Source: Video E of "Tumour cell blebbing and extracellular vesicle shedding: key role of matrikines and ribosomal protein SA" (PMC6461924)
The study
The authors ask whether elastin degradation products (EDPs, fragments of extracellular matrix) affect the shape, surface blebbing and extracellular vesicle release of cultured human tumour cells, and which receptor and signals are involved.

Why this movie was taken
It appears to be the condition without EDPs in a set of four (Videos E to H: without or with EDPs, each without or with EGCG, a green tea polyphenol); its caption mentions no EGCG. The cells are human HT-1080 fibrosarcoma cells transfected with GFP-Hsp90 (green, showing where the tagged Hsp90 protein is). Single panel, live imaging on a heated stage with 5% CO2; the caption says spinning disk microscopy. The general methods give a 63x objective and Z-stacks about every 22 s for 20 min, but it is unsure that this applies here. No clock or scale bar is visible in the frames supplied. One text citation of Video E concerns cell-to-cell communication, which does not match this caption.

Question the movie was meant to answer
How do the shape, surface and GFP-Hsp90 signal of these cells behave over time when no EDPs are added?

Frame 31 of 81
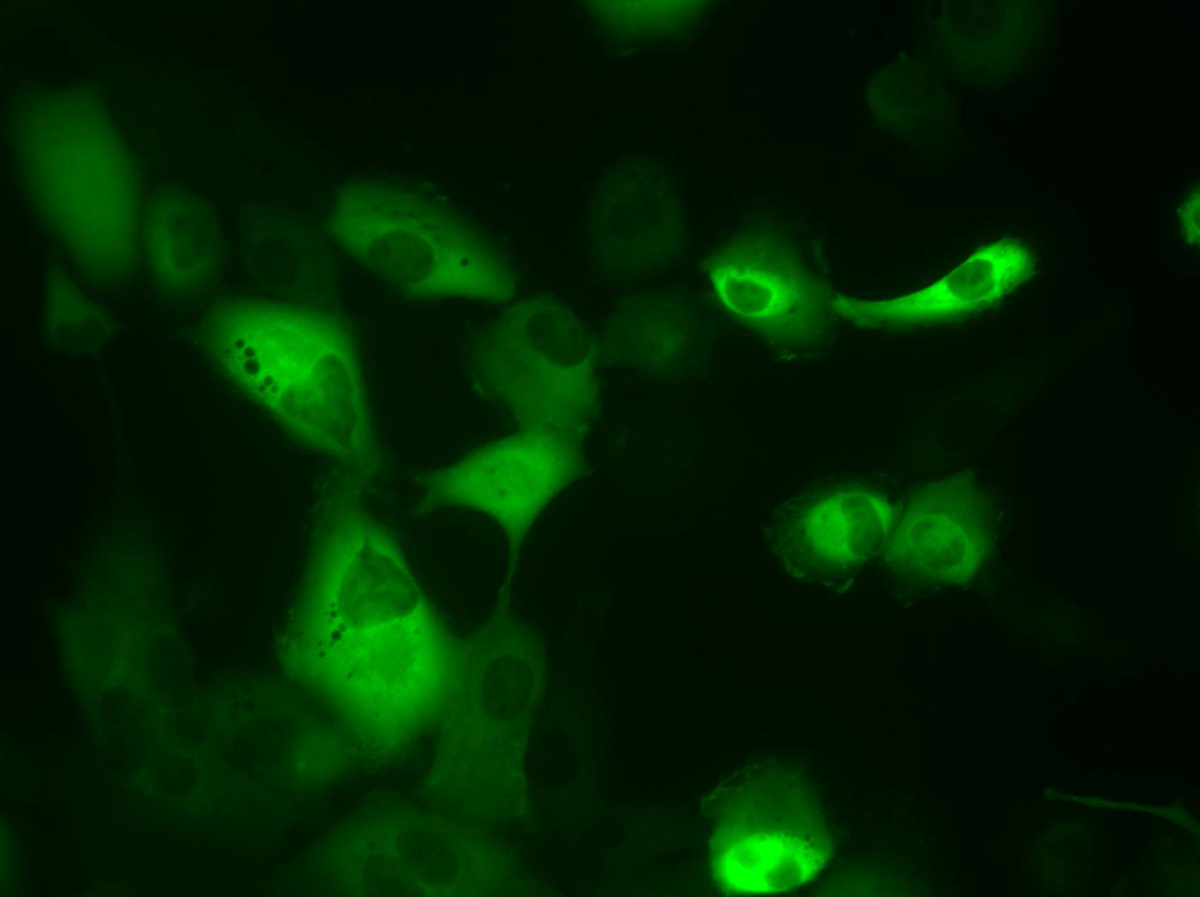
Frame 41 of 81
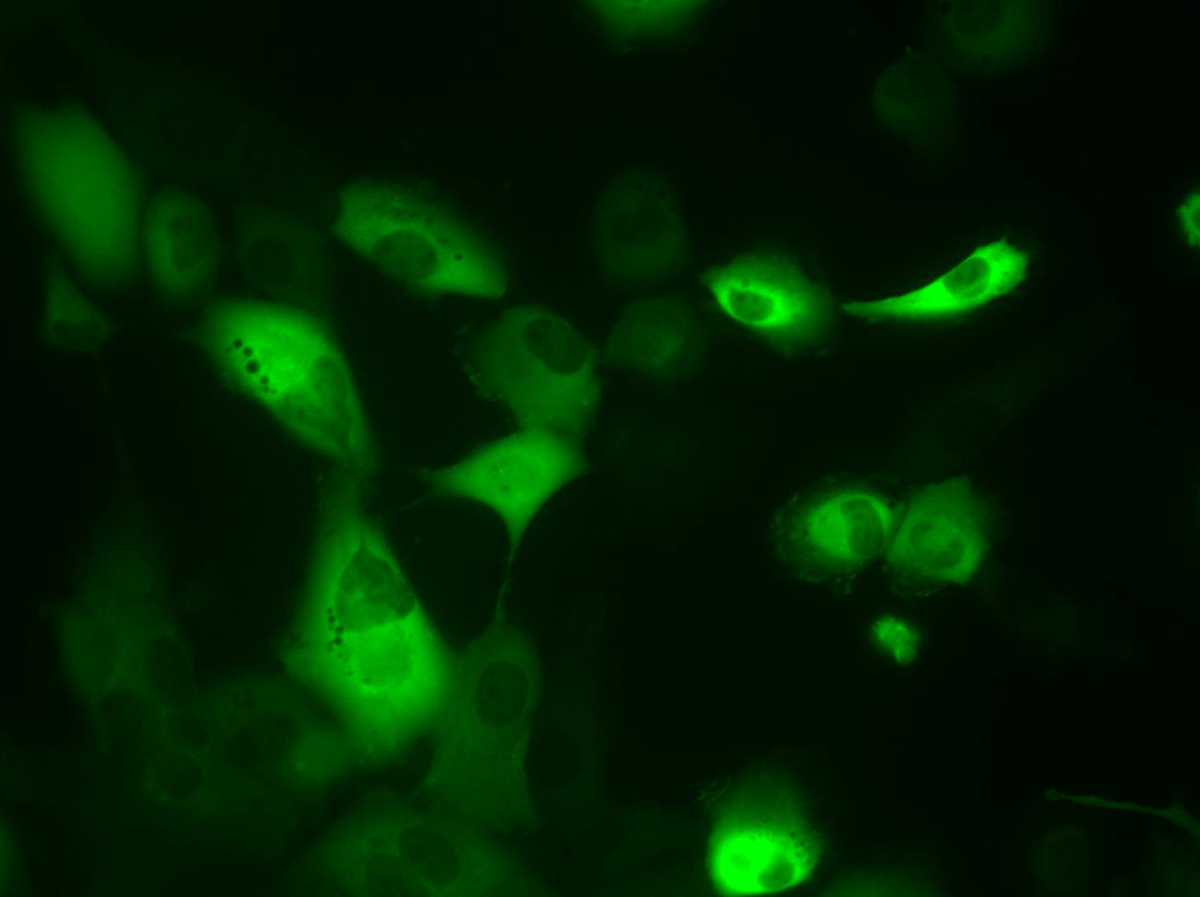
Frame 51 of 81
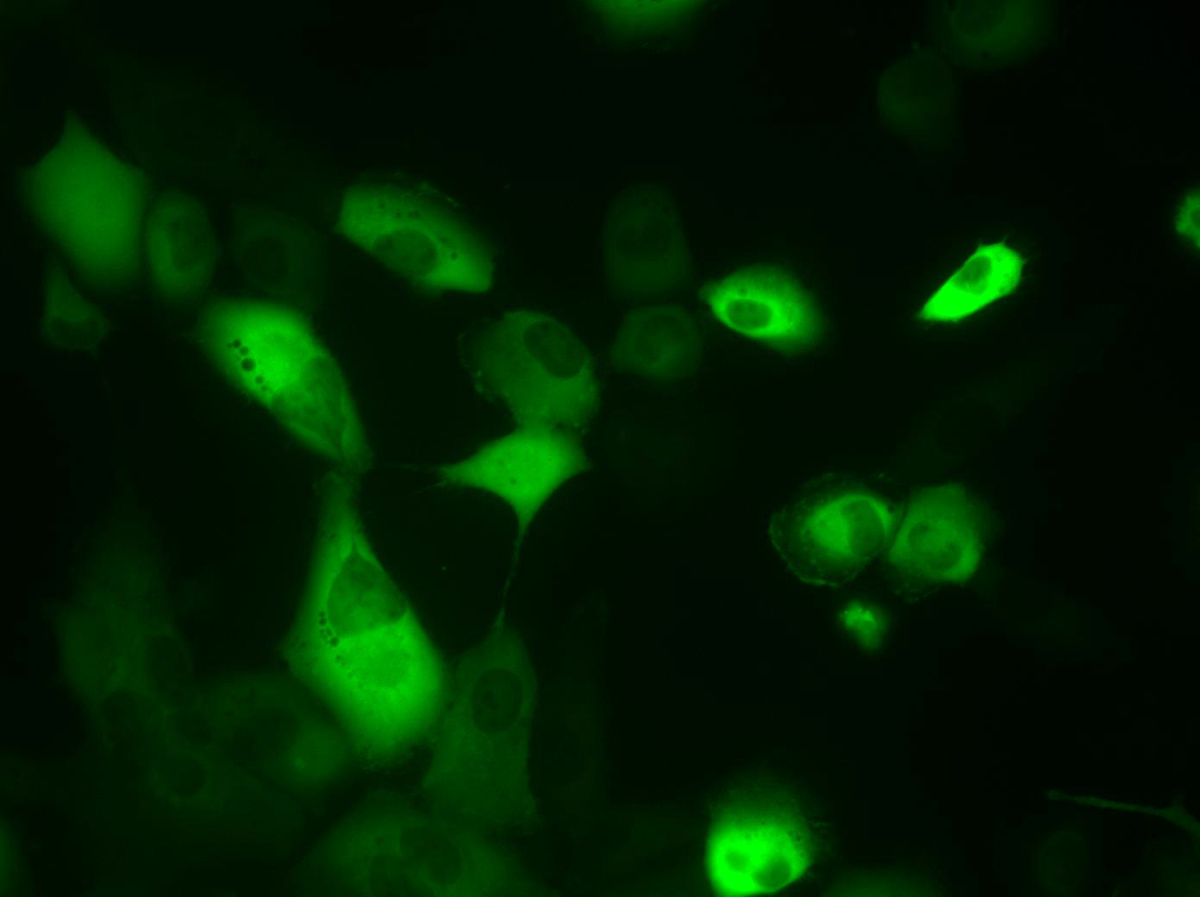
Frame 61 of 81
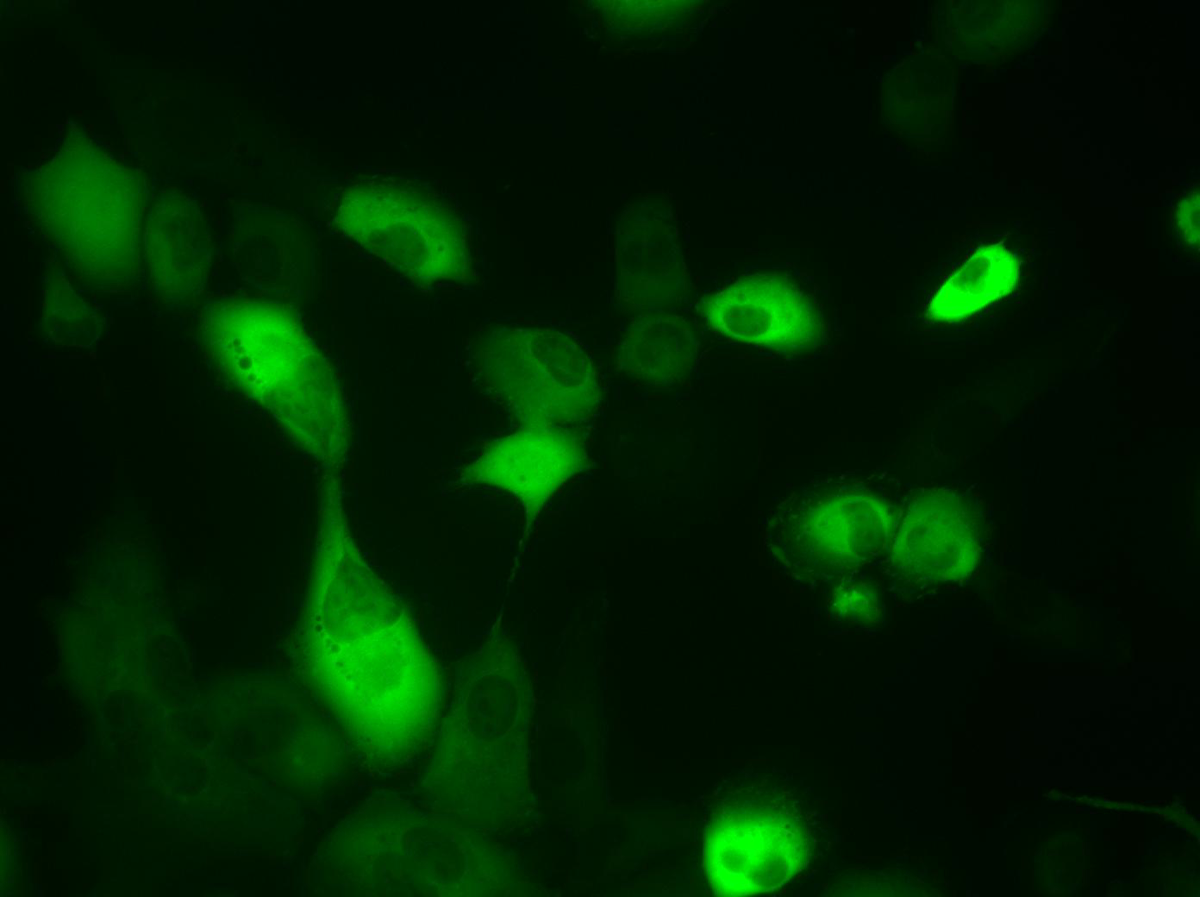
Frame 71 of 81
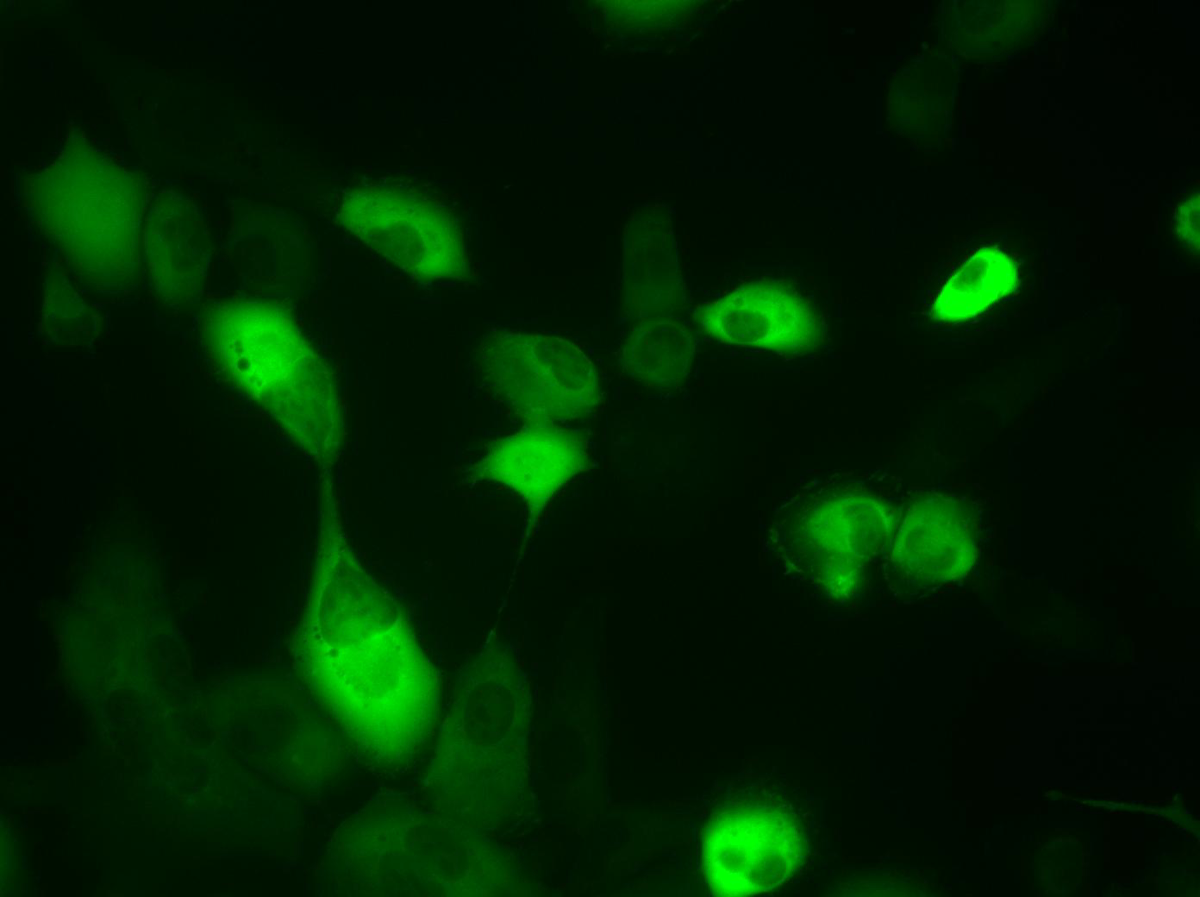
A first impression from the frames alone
Mechanical relay: one pair of neighbours snaps apart, and a second pair follows one step later. Seen: the thin strands from the bright cell's left corner vanish as that corner shortens and the neck edge bows the other way. One step later the upper central cell pulls in its blunt end and the dim cell's facing top flattens. The dim cell abuts the bright cell, so the bright cell's recoil could have passed load on through that contact. Cells outside the chain, such as the long spindle cell, do not jump. Established: tethered cells under actomyosin tension recoil in opposite directions when the link fails. Inference: contraction and adhesion loss may spread through cell contacts, so retraction of single cells in such a field may not be statistically independent.

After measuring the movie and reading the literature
Two neighbouring cell links snap one after another
In one crowded field of shrinking tumour cells, one pair of linked cells snapped apart and an adjoining pair snapped one frame later, but the second pair was already speeding up before the first snap, and six other snaps in the same movie set off no such follower, so cause is not shown.

What cannot be tested comes first. Whether one release causes another needs a cut strand, a force readout and faster imaging; none exists here. The sequence was seen once.

The two recoils are real. Between frames 53 and 54 the last thin strand from the bright cell to the neck of the two large cells disappears. The bright cell's corner moves right at 4.2 px per step, up from 1.0, and the neck moves left at 3.8, up from 1.3. Between 54 and 55 the upper cell's blunt end and the dim cell's top spring apart at about 7.5 and 8 px per step, then relax. There is no stage jump, and the brightness steps lie elsewhere. Opposite, decaying movement fits release of stretched links; actomyosin tension is inferred.

The relay is less secure. The bright-dim contact does shift the way a relay needs, but by about 0.4 px (z 3.5), and the dim cell's middle hardly moves. The second pair was not at rest: its upper end drifted at 0.6-0.8 px per step, reached 1.1 at frame 53 (z -3.9), before the first visible release, and 1.7 at 54. The first link was failing too, since its lower strand had faded by 52. A nudge to an almost broken link is not excluded.

Counts favour coincidence. Of seven recoils viewed in this movie, only this one was followed by a second neighbouring pair; the other six were not, and at least four of those also crept one step before snapping, with no neighbour to push them. Among nine recoils viewed in Videos F, G and H, one in F is roughly similar. Neighbouring events within one step were not commoner than after time shuffling in E (p 0.17) or G (p 0.59); F is suggestive (p 0.06; 0.04 against uniform times); H had too few.

The source paper, in the passages and figures I opened, does not discuss this. The nearest known work is paired recoil of colliding hemocytes, with tension across neural crest contacts close behind. What is left as new is a single back-to-back sequence across a shared neighbour.

One by-product matters. Frame 1 is almost identical to frame 81 (r = 0.999) and unlike frame 2 (r = 0.72). S Fig 9b appears to use it as 'Ctl t0min', and its t20 panel resembles frames 58-62. The printed control looks static although its cells retract from about frame 12 to 81 (area 0.366 to 0.240, approximate because brightness also changes).

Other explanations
1. Mechanical relay: snap 1 adds the last load to a link already failing (about 18%). For: contact shift of the right sign (z 3.5), strong acceleration of both sides of link 2 in the same step, one roughly similar sequence in F. Against: acceleration already at 53; 0.4 px against an 8 px recoil; dim mid-body barely moves; 1 of 7 recoils in E. Order within a step cannot be resolved.
2. Common trigger, such as a local contraction pulse or light-driven retraction (about 14%). For: the whole field retracts, and the no-EDP cells of Video G do too. Against: no unlinked cell was seen to jump at 54-55. Phototoxicity is untested.
3. Imaging artefact at 53-55 (under 3%). Against: no global shift or brightness step; local, opposite-signed, decaying motion.

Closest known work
Nearest: PMC4398973 (opened). Colliding Drosophila hemocytes build lamellar tension across an intercellular link, then both partners recoil at once, faster than free retractions. Same: paired recoil on separation. Differs: two-cell collisions; no second pair in the passages read.

PMC5988567 (opened). In neural crest, tension builds across a contact; cutting it makes 70% of pairs separate within 3 min against 20% uncut. Differs: pairs only.

PMC10165398 (opened). Partial loss of adhesion drives further loss and rounding within single HeLa cells. Differs: no passing between cells in the passages read.

PMC11525174 and PMC8718804 (not opened, abstracts only): rupture of stretched epithelial monolayers; blue light altering PC3 motility.

Left as new: one back-to-back sequence across a shared neighbour in sparse HT-1080 cells, without shown cause.

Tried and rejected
A visible tether between the upper and dim cells: only haze and compression blocks. A 40-px tile detector: too many hits, replaced by a blob detector. Some edge lines missed the cell; patch motion used instead. Global jolt at 54-55: rejected. The event list for E (13) includes drifting debris at 31-36 and compression blocks at 53, so the clustering p values are rough. Neighbour counts in a check are by eye within crops.

